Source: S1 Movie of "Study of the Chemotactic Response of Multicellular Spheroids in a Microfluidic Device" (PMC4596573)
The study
The authors embed multicellular spheroids or single cells of human cancer lines in collagen inside a microfluidic device, set up gradients of fetal bovine serum (FBS) across it, and film how the cells respond.

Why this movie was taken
It is the gradient experiment with one spheroid of OSC-19 human oral squamous carcinoma cells (about 2,000 cells seeded per spheroid) in 1.5 mg/ml collagen in the central microchamber. The rows of pillars at left and right separate the chamber (1000 µm wide) from the lateral channels. As labelled, the left channel carries medium with 0% FBS and the right one medium with 10% FBS. Brightfield, single view, no fluorescent marker; 37°C, 5% CO2. The printed clock runs from 17:00 to 28:10, read as hours:minutes, which gives about 10 min between frames; its zero point is not stated. No scale bar in the frames shown.

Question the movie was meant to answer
How do the spheroid and its cells behave over time when serum is supplied from one side only?

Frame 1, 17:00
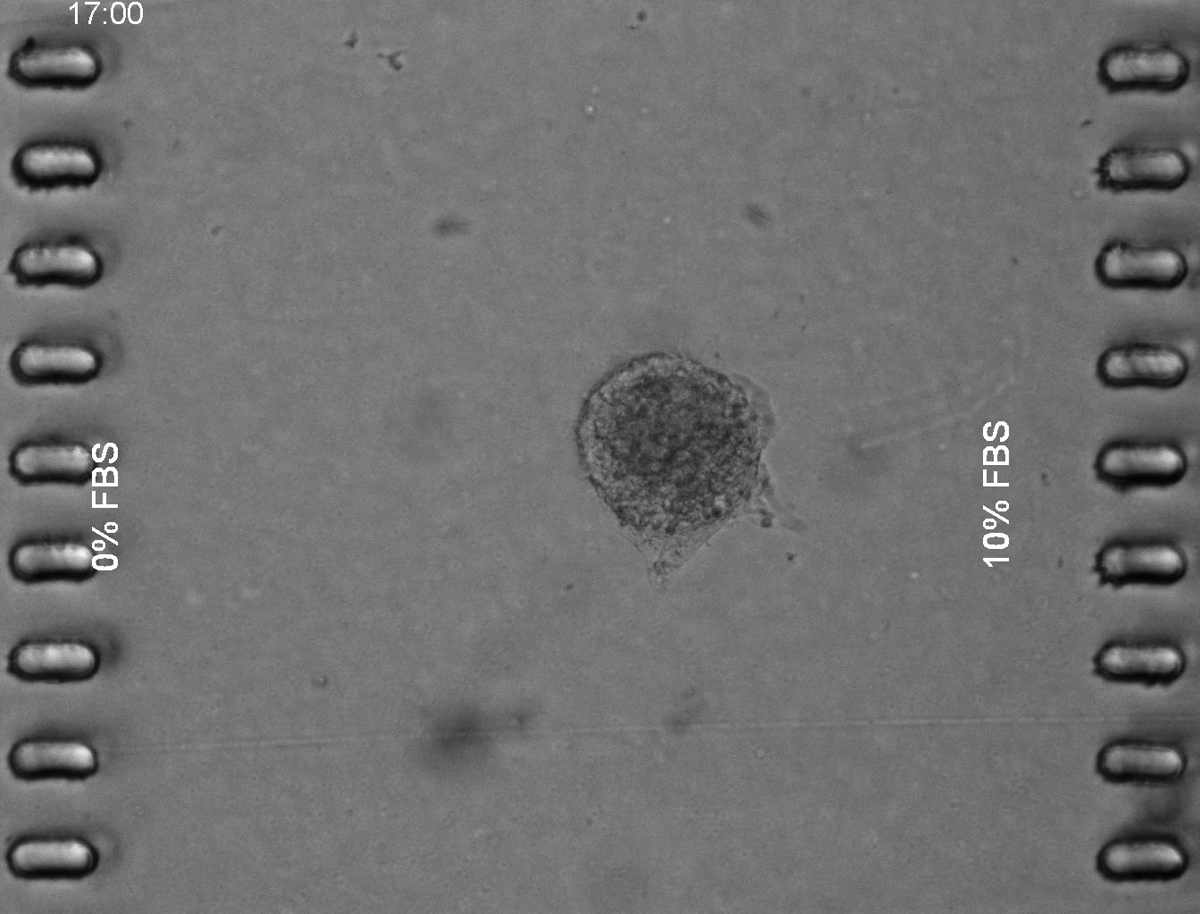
An OSC-19 spheroid is a ball of squamous carcinoma cells held together by cadherin junctions and surrounded by collagen I, which its outer cells can grip through integrins, pull on and, with proteases, cut through. Such epithelial-derived cells often invade as cohesive strands, with leading cells pulling followers, rather than scattering singly. Serum diffusing through the gel from one channel should set up a gradient of growth factors, lysophospholipids and adhesive proteins. The experiment asks whether the cells read its direction, as chemotaxis requires, or simply become more motile where serum is richer.

The spheroid is still compact, roughly 200 µm across judging by the chamber width, and its multilayered core blocks the most light. Its surface is already asymmetric: the margin facing 0% FBS is smooth and rounded, while a thin cellular veil and a pointed, branching protrusion extend from the serum-facing flank. A second, broader wedge protrudes roughly across the gradient, so outgrowth is biased but not strictly aligned. The cells probably began invading before this frame, since the clock's zero is unknown. The gel toward the serum-free channel contains no obvious migrating cells. One frame cannot separate chemotaxis from an uneven starting shape or local matrix differences.

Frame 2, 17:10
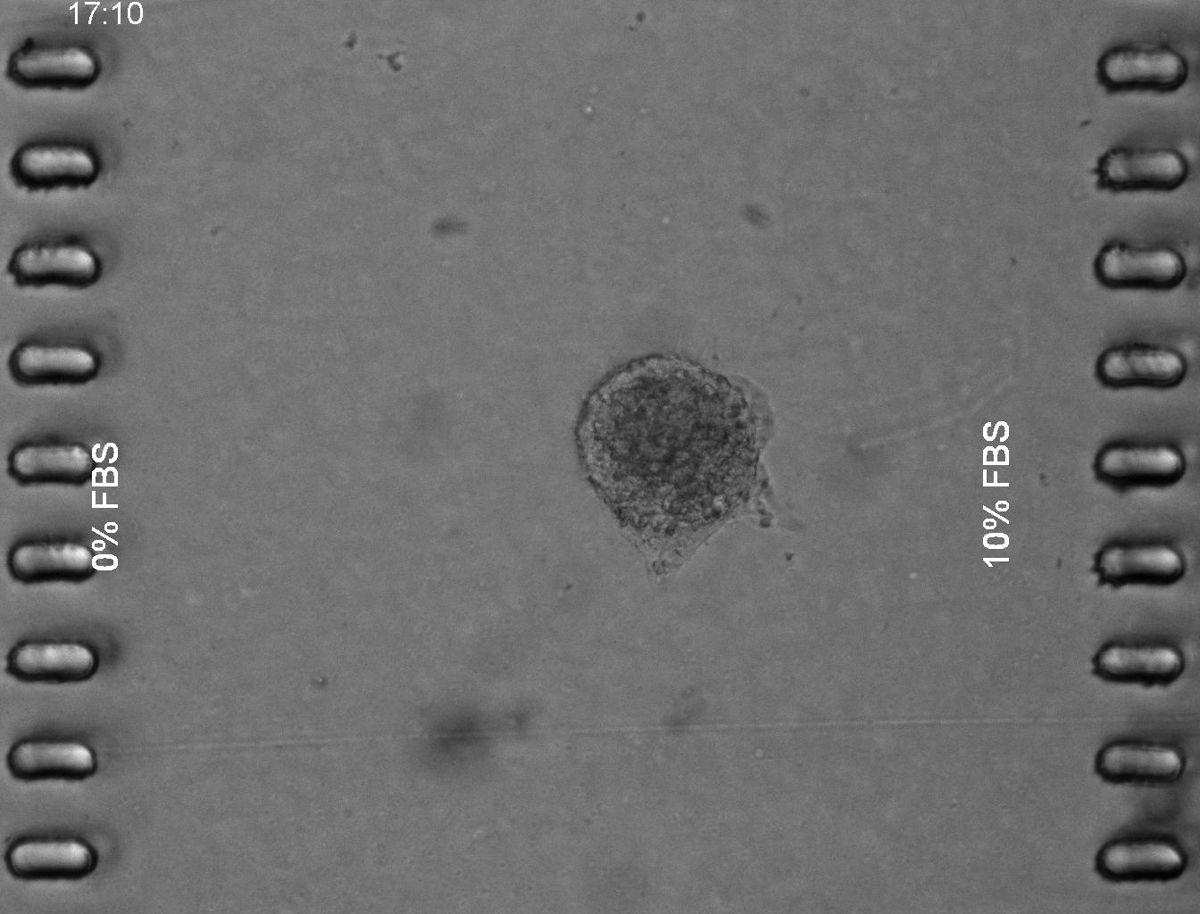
The spheroid keeps its shape over these ten minutes. The core is equally dense, the margin facing 0% FBS is still rounded, and the veil and branching protrusion on the serum-facing flank reach about as far into the collagen as before. The tip of the broader wedge may have drawn back a few micrometres, but that is too close to the small shift of the whole field to count as retraction.

This stillness fits slow, cohesive invasion. In collagen, carcinoma cells commonly advance by only micrometres to about ten micrometres per hour, because a leading cell must grip fibres, pull or cut a path, and bring its attached neighbours along. Ten minutes is probably too short for net advance to show, even if the tips are extending and withdrawing finely. The existing asymmetry is therefore stable over this interval, but there is still no evidence that serum is steering it.

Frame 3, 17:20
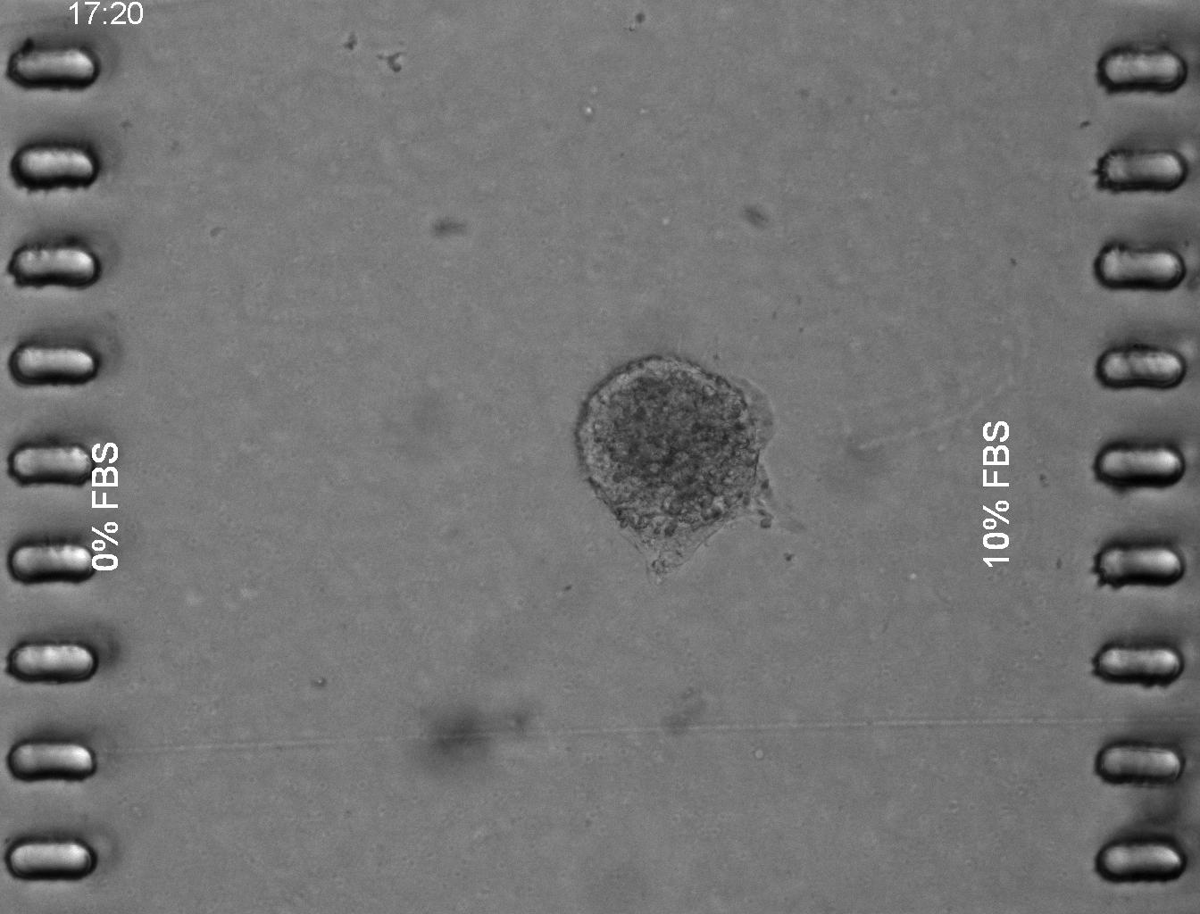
The spheroid again makes no measurable net advance. Its serum-facing veil and branching protrusion reach about as far into the collagen as before, and the margin toward 0% FBS stays smooth. In the broader wedge, the tip lies at, or a few micrometres beyond, its previous position, so the slight drawing back suspected at 17:10 has not continued. The wedge's interior looks a little clearer and its cells more distinct, which could mean they are shifting against one another, but a small focus change would look the same.

A tip that hovers in place is what one would expect if leading cells are probing and gripping fibres without yet pulling their attached neighbours forward, though neither adhesions nor fibres are resolved here. No cell has detached, and the gel on the serum-free side still shows no obvious migrating cells. Twenty minutes of stability therefore says little about whether serum guides direction.

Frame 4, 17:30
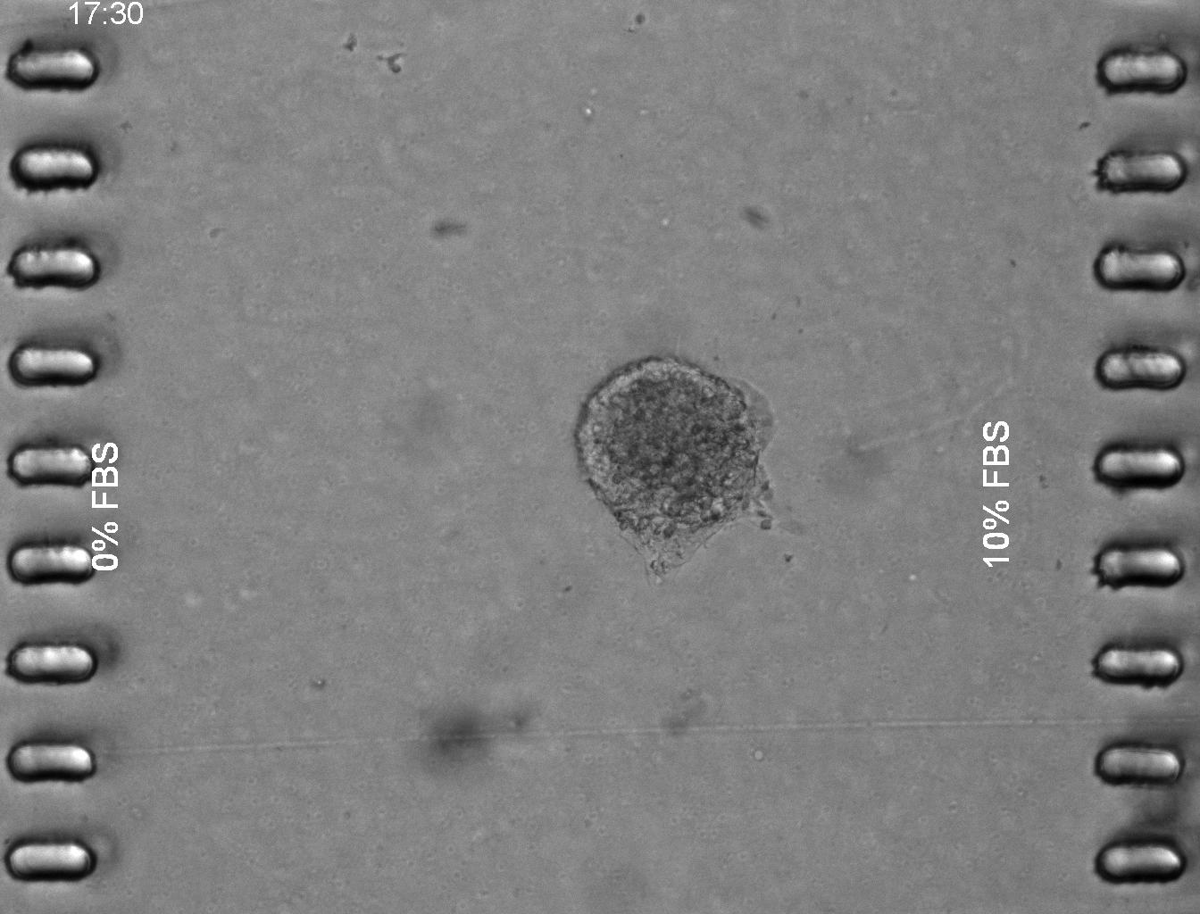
The spheroid still makes no measurable net advance: the veil and branching protrusion on its serum-facing flank keep their reach, its core stays dense, and no cell has detached. The broader wedge shows the only hint of activity. Its cells look slightly rearranged near the tip and its serum-side edge is a little easier to follow, but the tip has moved no more than a few micrometres, so focus or field shift could account for this.

The stable shape need not mean the cells are idle. The wedge tapers along fairly straight sides, and the margin between veil and branching protrusion curves inward, as cell sheets often do when actomyosin tension pulls between anchored points. Leading cells are probably holding collagen under traction while junctions to their followers resist advance, though no fibre displacement is resolved to confirm it. The gel toward 0% FBS remains without obvious migrating cells, so thirty minutes adds no new evidence for serum guidance.

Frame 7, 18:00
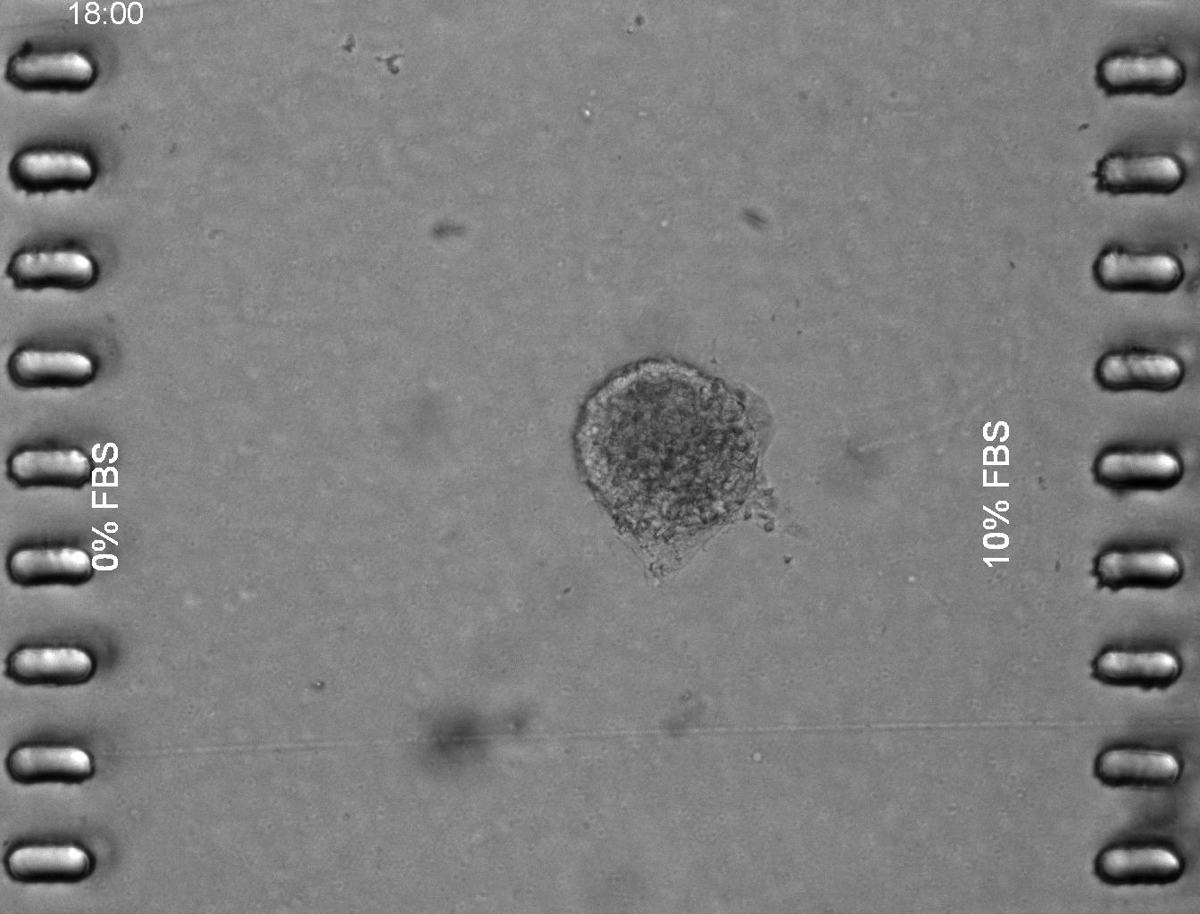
The spheroid's serum-facing side now seems to be rearranging from within rather than lengthening. At the base of the branching protrusion, rounded cell bodies have become bulkier and more distinct over these thirty minutes, while its far tip has gained at most a few micrometres. Cells along the inner border of the veil also stand out more individually, but the veil's outer edge has barely moved.

This would fit followers crowding into a path that leading cells have already opened, with neighbours exchanging places as their junctions remodel. A slight focus change could exaggerate the new cell outlines, and single cells cannot be tracked from the core into the protrusion.

The broader wedge keeps its tip position, and the margin toward 0% FBS stays smooth, with no cell detached. The clearest activity is therefore on the serum side, but at outgrowths that already existed, so serum guidance remains unproven.

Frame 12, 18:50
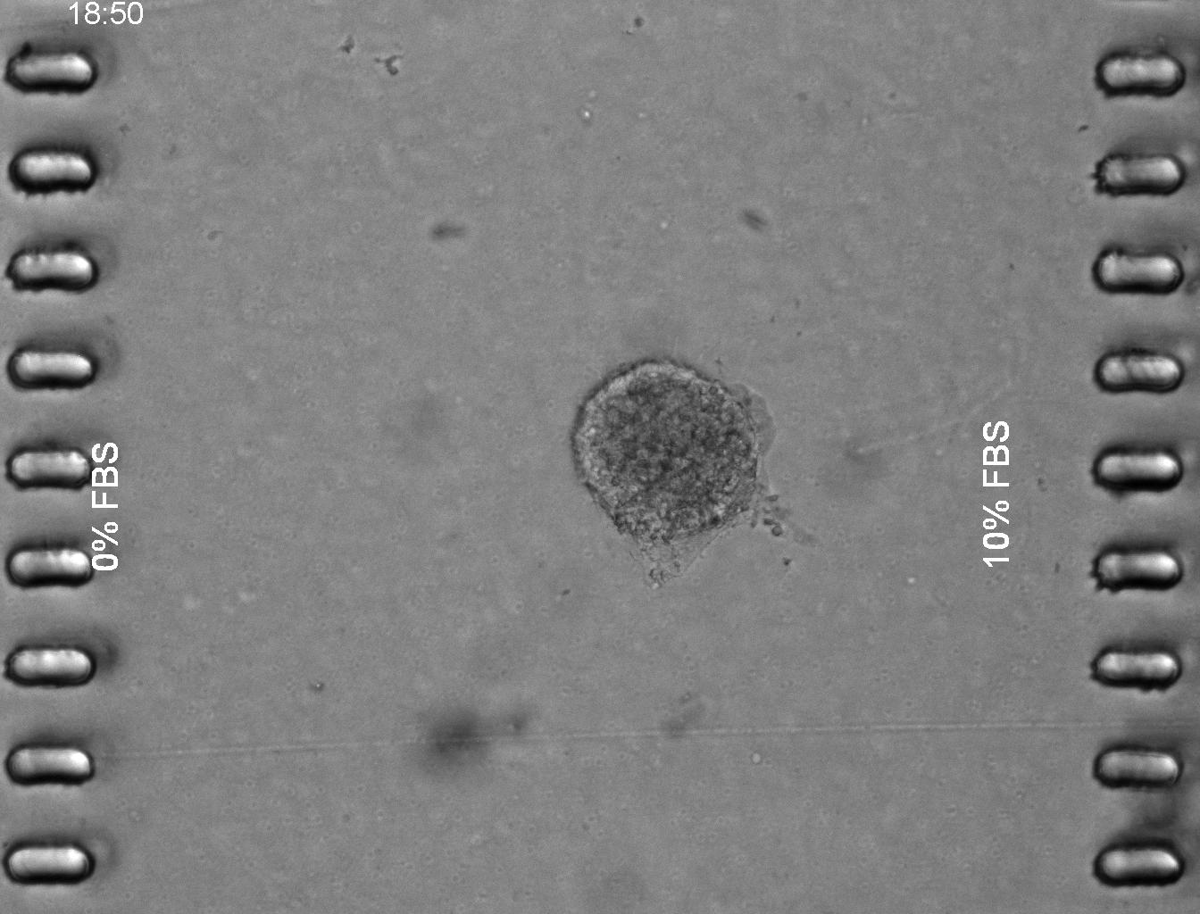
The branching protrusion on the spheroid's serum-facing flank now makes the first modest net advance. The pale cell at its tip lies roughly 10 µm farther into the collagen than at 18:00, more than the small field shift explains. The rounded cell bodies that had bulked up at its base also sit farther out, leaving a thinner link to the spheroid margin. One dark, round body can be followed from frame to frame and moves out about 9 µm, nearly keeping pace with the tip. That supports the earlier suggestion of material behind the leader moving along a path it has opened. About 10 µm in fifty minutes suits slow collective invasion, in which traction and probably matrix cleavage limit the pace.

The veil's cells look thicker and more granular with little outward gain, perhaps as cell bodies move into its thin sheet. The wedge's tip gains at most a few micrometres, and the 0% FBS margin remains smooth. The advance runs obliquely toward serum, but one pre-existing protrusion cannot establish chemotaxis.

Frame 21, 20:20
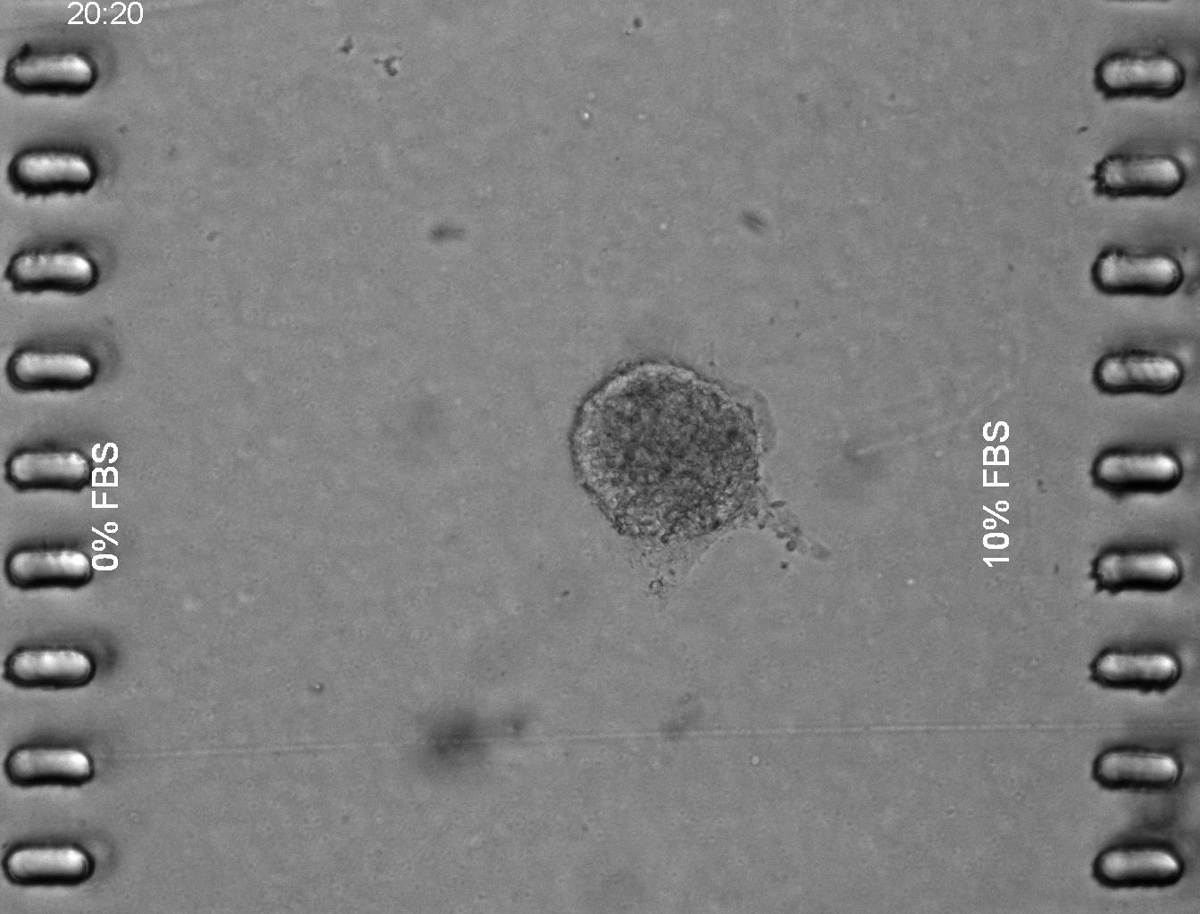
The branching protrusion is consolidating into an invading strand. Its tip moved steadily over these ninety minutes, ending about 20 µm farther into the collagen, a pace similar to the preceding fifty minutes. The strand now has a blunt, better-defined leading cell, and cell bodies that were clustered near its base are spread along its length. The dark round body on the strand's edge travels about 20 µm as well, keeping pace with the leader. The advance is therefore more than a thin process reaching out: bodies behind the leader move along the same track. The link just behind the leader is pale and thin, so how firmly it is joined to them is uncertain. It may be widening the route by proteolysis or fibre displacement, neither of which is visible.

The veil keeps its outer edge and looks smoother, so its earlier thickening has not continued. The wedge also advances, its tip cluster moving outward about 8 µm across the gradient while its interior becomes paler, perhaps because its cells are flattening, though focus could contribute. The oblique strand is the faster of the two, while the 0% FBS side remains without outgrowth, consistent with serum guidance but also with persistence along an opened path.

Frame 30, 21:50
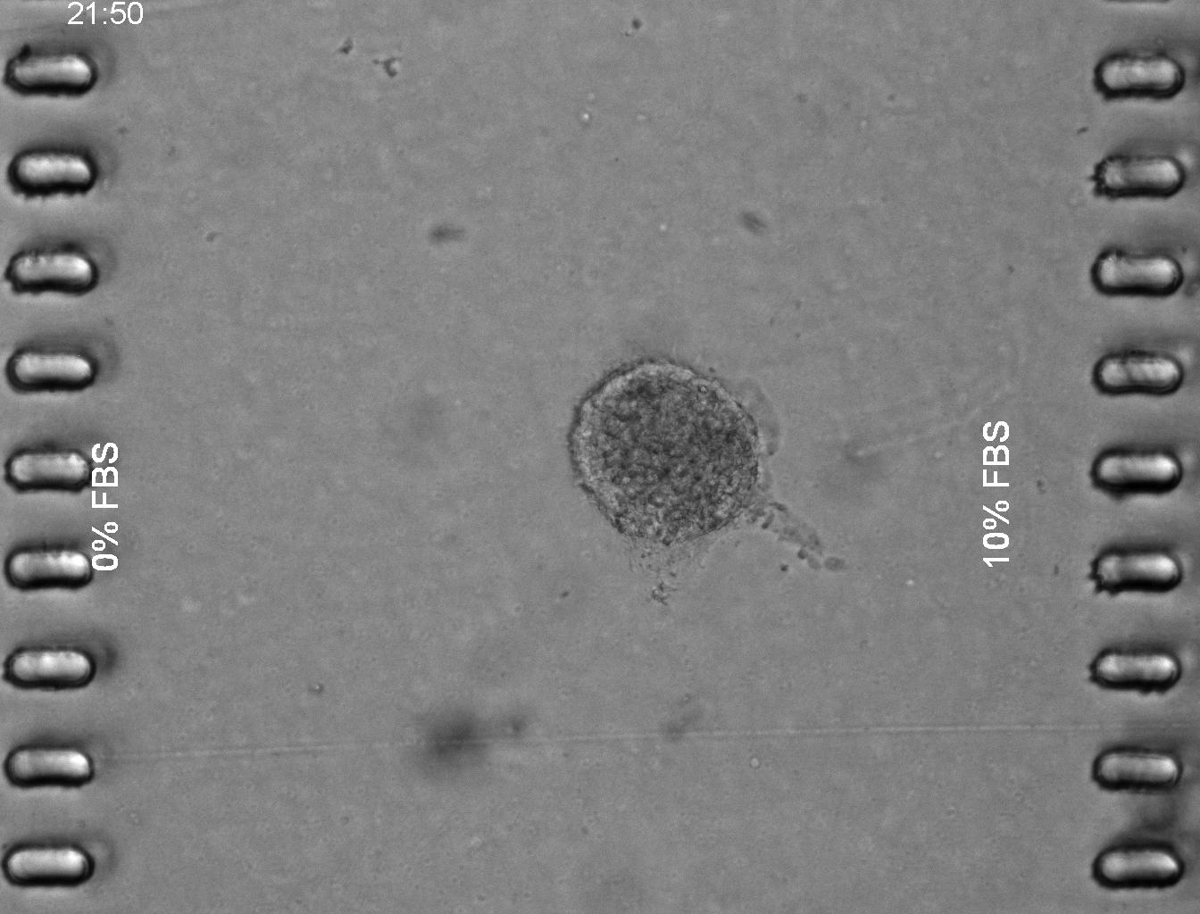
The invading strand keeps extending, its tip gaining nearly 20 µm in ninety minutes on the same oblique course, roughly 35° to the gradient. No turn toward serum is resolved. The main change is at the front: the leading cell rounds up and, from about 21:40, a pale gap a few micrometres wide separates it from the cell bodies behind. A faint bridge was still visible earlier in the interval, so the leader has probably outrun its followers, although a process too thin to resolve could still join them. Two bodies lie behind it, a small pale one next to a dark round body on the strand's edge, and a larger cell with a dark spot on the veil-facing side. Both move outward. A separate dark body in the gel beside the strand stays put and is probably debris.

The leader can therefore move without visible contact for at least ten minutes, so simple towing through intact junctions is not certain here.

The veil becomes more uneven and its edge moves out about 5 µm. The wedge's tip cluster advances about 6 µm. The margin directly facing 0% FBS remains smooth, but a faint, out-of-focus shadow is gathering on the margin opposite the wedge and may be another outgrowth starting.

